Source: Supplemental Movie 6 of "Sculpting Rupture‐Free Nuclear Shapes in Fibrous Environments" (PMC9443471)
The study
The authors build suspended networks of fibronectin-coated polystyrene fibers of controlled diameter, as a simplified stand-in for fibrous extracellular matrix, and ask how fiber diameter and arrangement affect cell shape, force, the cytoskeleton and the nucleus. The main figures use C2C12 mouse myoblasts; the movie itself does not print the cell line.

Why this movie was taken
Natural matrix mixes fibers of different diameters, so the authors made three-fiber sets whose middle fiber differs from the outer two. Here the horizontal fibers are labelled 200, 800 and 200 nm. The vertical fibers labelled 2000 nm at left and right are supports, fused to the thin fibers and about 250 µm apart by design. A droplet of cell suspension was placed on the network. Single-panel greyscale time-lapse light microscopy (20x objective), with no fluorescent marker and no drug treatment mentioned. Frames were taken every 1 to 3 min; the printed clock (h:min) runs from 00:00 to 01:03. No scale bar is visible.

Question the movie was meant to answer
What happens to the shape and position of a cell, and to the fibers it touches, during about the first hour on this mixed-diameter network?

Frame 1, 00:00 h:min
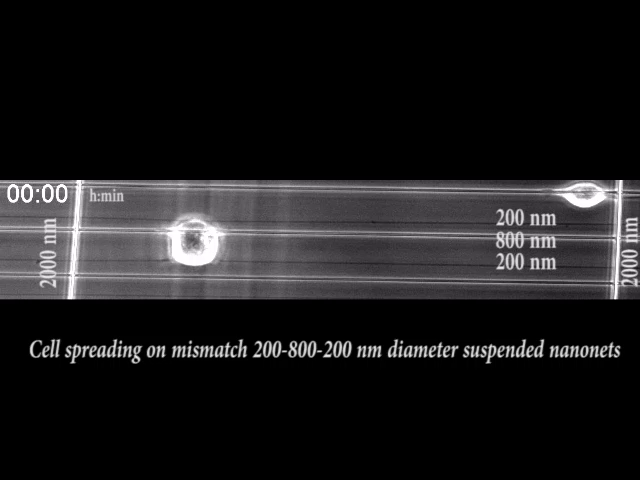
A cell fresh from suspension, probably a C2C12 myoblast, has caught on the middle 800 nm fiber and has barely begun to spread. Its body is still thick and round, about 25 µm across, refracting light into a bright rim. Most of it sits on the side of the lower 200 nm strand, but it is wide enough to overlap all three fibers of the set. Short tapered points where it meets the 800 nm fiber, and faint dark nubs where it meets the lower strand, suggest that the membrane is starting to extend along them. A second cell, on a thicker fiber outside this set near the far support, is already drawn into a spindle, so attachment is not synchronous.

The fibers offer fibronectin only along narrow lines separated by open gaps. In other adherent cells, integrins bind fibronectin, actin polymerization pushes protrusions outward, and adhesions coupled to actomyosin then pull on the matrix. Here a cell can gain area only by following a fiber or bridging to a neighbour. At equal length and tension, thinner fibers should bend more easily, so the 200 nm strands may yield where the 800 nm one resists. All three run straight to within about half a micrometre now, so little pulling is evident. The test is whether this cell engages every fiber it overlaps, and which of them it deflects.

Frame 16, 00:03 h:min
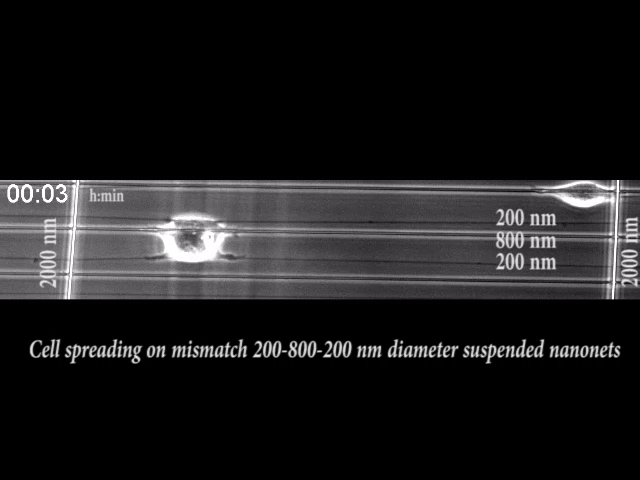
The cell is spreading along all three fibers of the set, changing within three minutes from a round body into one anchored at several places, and it has already begun to pull. Slender protrusions now run both ways along the lower 200 nm fiber, its contact with the 800 nm fiber has lengthened, and its upper margin has flattened along the other 200 nm fiber. Both thin strands tilt slightly toward the cell, by roughly 1 µm where they meet it, while the 800 nm fiber stays straight.

The sides curve inward between the 800 nm and lower 200 nm fibers, as expected of a membrane and cortex under tension between adhesive lines. Actin-driven protrusion guided by integrin–fibronectin contacts probably drives the spreading, though passive wetting-like spreading could contribute, and surface tension alone might account for so small a pull. The thick, refractile body shows that flattening is incomplete. The second cell, on its thicker fiber outside this set, lengthens slightly.

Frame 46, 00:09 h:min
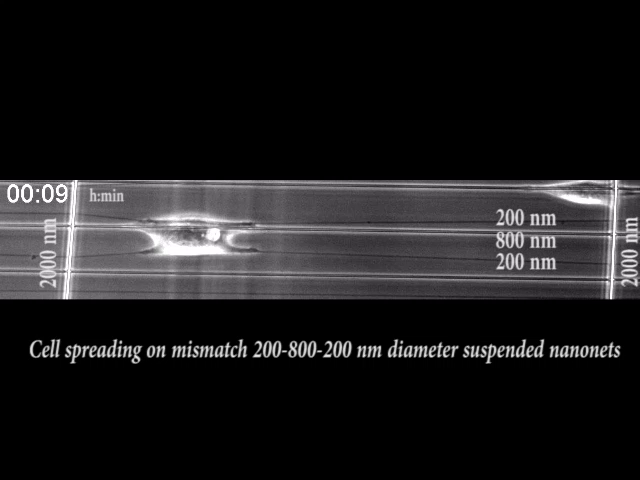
The cell is now pulling harder as it spreads, drawing the two 200 nm fibers inward toward the 800 nm one. Each thin strand slopes toward the cell from its anchorage at the support, displaced by about 3 µm where it meets the cell, roughly double the pull six minutes ago, while the 800 nm fiber stays straight. This unequal yielding fits thinner fibers bending more easily under similar loads. In similar arrays of suspended parallel fibers, such inward bending is read as the force cells exert (PMC7374753). Actomyosin contraction acting through young integrin adhesions is the likely source, although cortical and membrane tension between the strands could contribute.

The cell meanwhile elongates along the fibers, its outer tips extending further and its body becoming longer and narrower across the set. The margins spanning the gap between the 800 nm and lower 200 nm fibers are now deep concave arcs, consistent with tension between adhesive lines. A bright round bulge persists beside the 800 nm fiber, perhaps a bleb or unspread cytoplasm. The second cell has also flattened further near its support.

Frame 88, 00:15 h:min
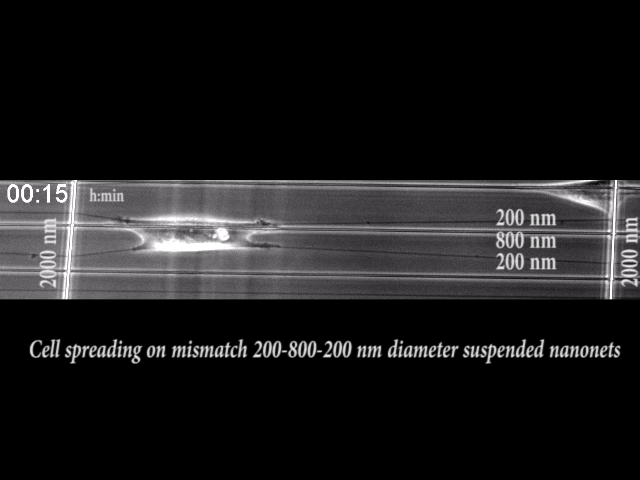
The cell keeps elongating in both directions while pulling harder on its thin fibers. Its tips advance along both 200 nm strands on each side, ending in small, dark, ragged patches that are probably protrusive, adhesion-forming ends. The concave margins between the 800 nm and lower 200 nm fibers move outward behind those tips, so the body follows, filling the gap while its free edges stay under tension.

Across the set, the cell narrows: its domed upper margin flattens, and the lower 200 nm strand is drawn closer to the 800 nm fiber, sloping more steeply from its support. The 800 nm fiber still shows no clear bend. Continued deflection as the cell lengthens suggests that contractility is building along with adhesion, probably through actomyosin, though surface tension could still contribute. The round bulge persists, so it is probably not a single short-lived bleb.

The second cell now spreads as a wedge between its fiber and the support, also using a crossing to bridge open space.

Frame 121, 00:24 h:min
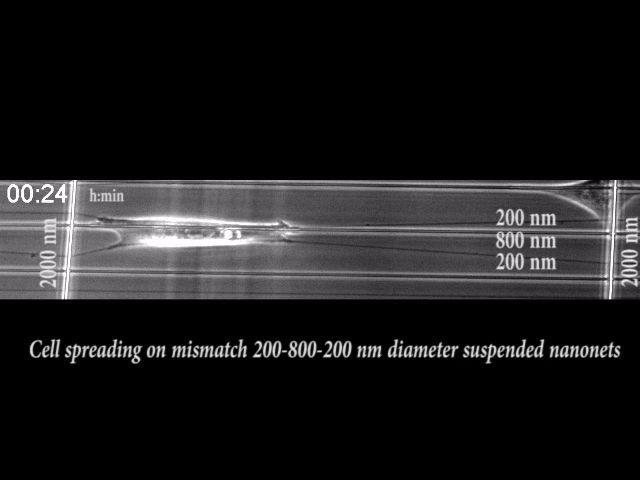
The cell keeps lengthening while gathering the fibers together, and its two ends now differ. At the end facing the far support, the concave gap between the 800 nm and lower 200 nm fibers shrinks over these nine minutes to a small notch, leaving a ragged tip where the two fibers, at first about 14 µm apart, are within about 5 µm of each other. Cytoplasm probably filled this gap as contraction narrowed it. At the opposite end the concave arc stays open but follows tips that advance along both 200 nm strands toward the nearby support.

Both thin strands slope in to the cell, by about 7 µm for the lower one and 4 µm for the upper one, which started only about 5 µm from the 800 nm fiber and so has little room left. The 800 nm fiber remains straight to within about 0.3 µm, strengthening the case for diameter-dependent yielding. The body thins across the set, and granular contents become clearer as it flattens, although the bright lower margin remains thick. The round bulge shrinks, looks ring-like, then appears as two spots, so vacuoles are as plausible as blebs.

The second cell has spread into a thin sheet across the support, and its long concave edge now reaches the upper 200 nm strand of this set beside the far support. Two cells may therefore share that strand.

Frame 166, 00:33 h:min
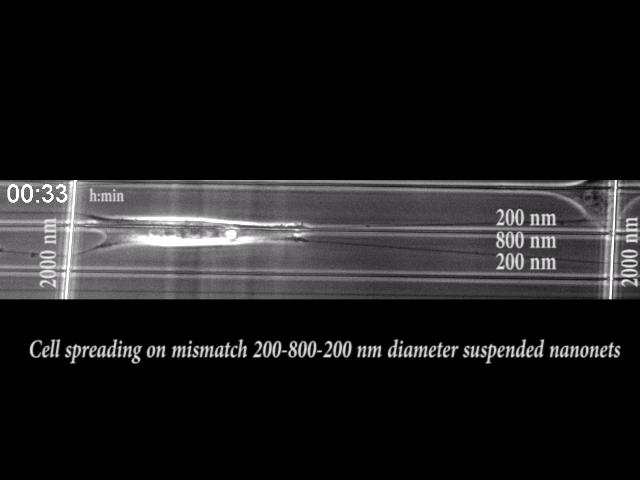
The cell is still lengthening at both ends while holding the fibers drawn in, but it now changes by steady extension rather than remodelling. Taking the supports as 250 µm apart, each end gains roughly 6–8 µm in nine minutes, slow enough to suit actin-driven protrusion with new adhesions forming along the fibers. Toward the near support, the concave arc advances with its tips and now lies close to that support. The thick, refractile lower margin moves much less, so a thin sheet lengthens ahead of the bulk cytoplasm. At the opposite end, tips on both 200 nm strands move outward beside the 800 nm fiber.

The lower 200 nm strand is drawn in only about 1 µm further, to roughly 8 µm, after gaining about 2 µm in the previous nine minutes, while the 800 nm fiber stays straight. The inward pull is levelling off, perhaps balanced by the stretched strands. The two bright spots become one round body by 00:30, possibly fusing vacuoles, though overlap or a bleb could look alike.

The second cell slides its free edge about 4 µm along the upper 200 nm strand, away from the far support, and extends a thin margin toward the 800 nm fiber. Beyond the near support, a dark tip like this cell's own appears on the lower strand, which already slopes in that span, so a third cell probably pulls there.

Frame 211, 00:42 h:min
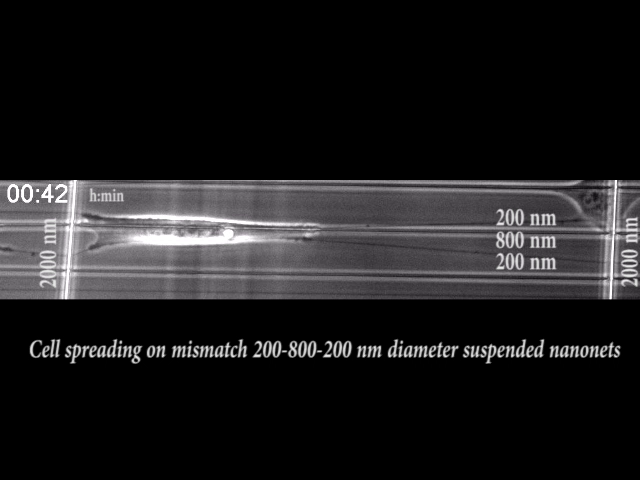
The cell is still extending along its fibers, but more slowly, as expected once easy early spreading gives way to extension against built-up tension. By the 250 µm support spacing, the far end gains roughly 5 µm in nine minutes and the concave arc at the near end about 4 µm, against 6–8 µm before. The tip on the upper 200 nm strand now lies within several micrometres of the near support, and the arc follows without flattening out, so its free edge is probably still under contractile and membrane tension.

The thick cytoplasm spreads only slightly toward the near end. A row of rounded, vesicle-like contents shows more clearly beside the 800 nm fiber, consistent with continued thinning. The round body persists almost in place, which favours a vacuole over a short-lived bleb.

The lower 200 nm strand keeps its deflection within about half a micrometre and the 800 nm fiber stays straight: the cell holds its pull without visibly increasing it. The second cell creeps about 2 µm further along the upper 200 nm strand, its free edge bowing into a deeper arc, as expected of a sheet under tension between adhesive lines. The dark tip beyond the near support also advances along the lower strand toward the junction.

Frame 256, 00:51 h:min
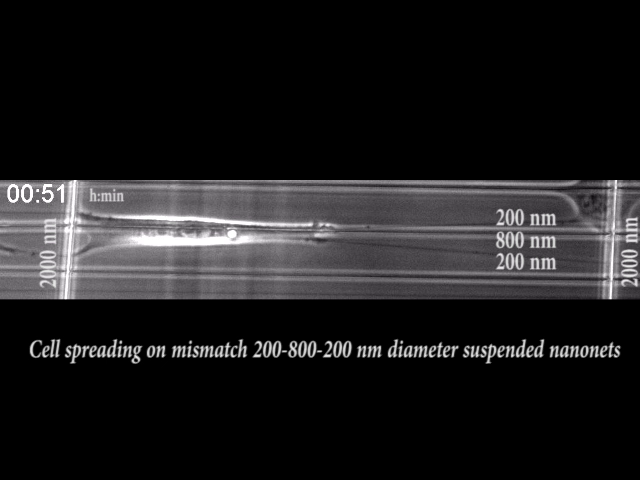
The cell has now nearly run out of free fiber at its near end, while its far end continues to grow. Near the support, its tips on both 200 nm strands reach or almost reach the fiber junctions, and the concave edge between the 800 nm and lower strands follows by only about 3 µm. The far end gains about 7 µm, so the slowing I described there was not sustained. Net growth is now biased toward the end with open fiber ahead.

The far tips are ragged, and by 00:51 the one on the upper strand breaks into small dark and bright knots, probably ruffles or local thickenings as actin-driven protrusion and adhesion are renewed. The cell's contents are being drawn apart: the round body moves about 2 µm toward the far end, while the vesicle-like contents at the other side of the body move about 2 µm toward the near support. The thick lower margin narrows slightly, consistent with cytoplasm feeding both extensions.

The lower 200 nm strand stays drawn in and the 800 nm fiber straight, so tension appears maintained. The second cell still advances along the upper 200 nm strand, but by little more than 1 µm, as its edge rounds into an arc.

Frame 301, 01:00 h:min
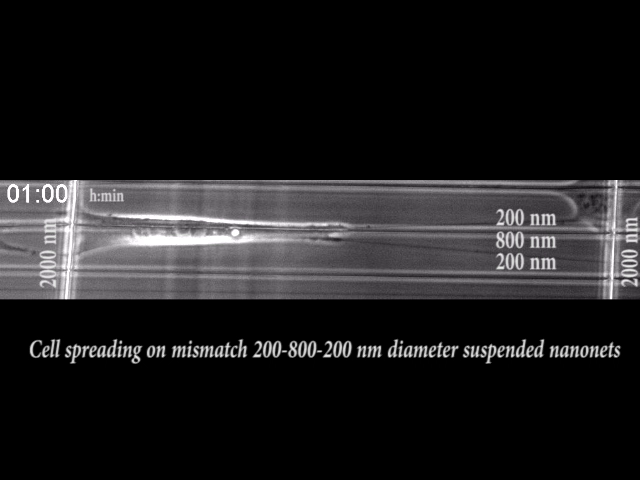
The cell is closing the last open gap at its near end and spreading onto the support, while still extending at its far end, so it now nearly spans from the support to the middle of the set. The concave edge between the 800 nm and lower 200 nm fibers moves about 4 µm closer in nine minutes, until it blends into the support's bright optical halo. From 00:54 the upper margin also sweeps away from the upper 200 nm strand in a concave arc that climbs the 2000 nm fiber, so contact with the support is very likely although the halo hides the adhesions. By 00:57 a small dark foot shows on the upper strand just beyond the support, probably this cell's tip crossing the junction. The dark wedge along the lower strand fades meanwhile, consistent with a tip broadening into thin lamella.

At the far end both tips gain roughly 5–8 µm, similar to the previous interval. The knots on the upper strand smooth out by 00:54 as that tip moves on, which favours transient ruffling over stable adhesions. The contents keep separating: vesicle-like contents move 3–4 µm toward the near support, while the round body drifts less than 2 µm the other way, and the thick lower margin thins further.

The lower strand remains drawn in and the 800 nm fiber straight: tension is held during elongation. The second cell's edge has almost stopped.

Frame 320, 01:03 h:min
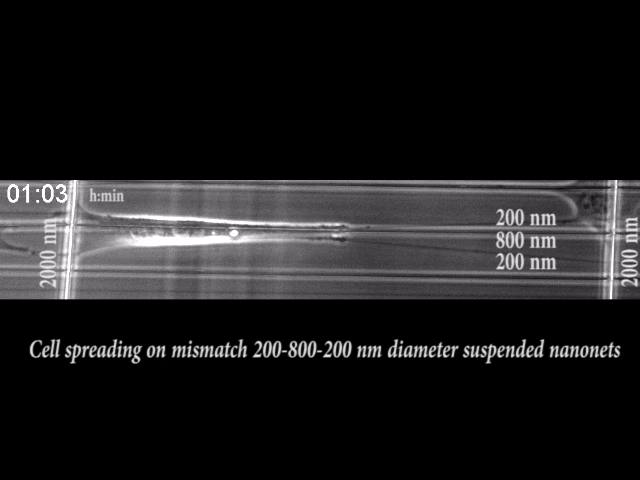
The cell keeps spreading onto and past the thick support at its near end. The concave arc of its upper margin where it climbs the 2000 nm fiber is now more open, and the dark foot on the upper 200 nm strand beyond the support lengthens, strengthening the case that the tip has crossed the junction. A thin lamella probably follows fibronectin on the support while its free edge bridges the corner under tension; the halo still hides the adhesions.

At the far end, the lower tip gathers into a compact dark knot with only about 2 µm of possible advance, probably transient ruffling. The round body shrinks and becomes oval almost in place, so it may be a vacuole losing volume, although a focus shift could contribute.

The lower 200 nm strand stays drawn in by almost 9 µm and the 800 nm fiber straight. Over the hour, a round cell has become a long multi-fiber sheet, deflecting the thin strands while the thicker one visibly resists. It no longer has the strands to itself: the second cell spans the upper strand beside the far support, and a dark tip backed by a curved edge, probably a third cell, has come along the lower strand from the neighbouring span.

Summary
A suspended cell can gain area only along fibronectin-coated fibers or by bridging the gaps between them. Integrin adhesion, actin protrusion and actomyosin contraction probably drive this, though the movie labels none of them. At 00:00 the cell was round, thick and about 25 µm long (from the 250 µm support spacing), overlapping all three fibers. By 00:03 it held all three and had begun to pull both 200 nm strands inward. By 00:09 it was about 55 µm long, with each strand displaced by about 3 µm. By 00:24 the gap at its far end had narrowed to a notch, while a concave edge stayed open at the near end. The lower strand's deflection rose steadily to about 8 µm by 00:30, then stayed at 8–9 µm while both ends extended. The near end then slowed at the support while the far end kept growing. From 00:54 a thin sheet climbed the 2000 nm support, and by 01:03 the cell was about 125 µm long. Late on, its contents were drawn a few micrometres toward both ends. A second cell, already attached near the far support, spread across a crossing, reached the upper 200 nm strand by 00:24 and advanced about 9 µm along it.

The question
The cell changed from a sphere overlapping the set into a long, tapered sheet anchored to all three fibers. Its body stayed roughly in place, so this was mainly two-ended spreading rather than migration. It drew the lower 200 nm strand in by 8–9 µm and the upper one by about 4 µm, limited by a start only about 5 µm from the 800 nm fiber, which itself shifted less than half a micrometre. The movie answers clearly for shape, position and unequal fiber bending. It answers only partly on mechanics: one cell is followed, force is not measured, the 800 nm fiber is pulled from both sides at once, and other cells load the same strands.

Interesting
1. Deflection arose mostly before 00:27, then held while the cell kept lengthening. The cell may regulate its tension, or the stretched strands may limit it. I am fairly sure of the plateau, not its cause. Calibrated fiber force measurements with a myosin inhibitor or washout would test it.

2. The far end gathered its fibers into a narrow tip, while the near end kept an open arc until it met the support. The strands are fixed apart at that support, so geometry could explain this, as could cell polarity. In the paper's two-fiber 200–800 nm movie, by eye, both ends keep an arc. Cells placed mid-span, with actin and adhesion markers, would separate these.

3. Neighbours share the strands. The second cell spans the upper one. Beyond the near support, a dark tip and curved edge advance along the lower strand (00:33–01:03), which slopes inward in that span from 00:03, so a third cell probably pulls there from outside the view. A dark foot on the upper strand beyond the near support (from 00:57) suggests that the main cell also crosses. A wider field, and laser-detaching one cell while tracking the strands, would test coupling.

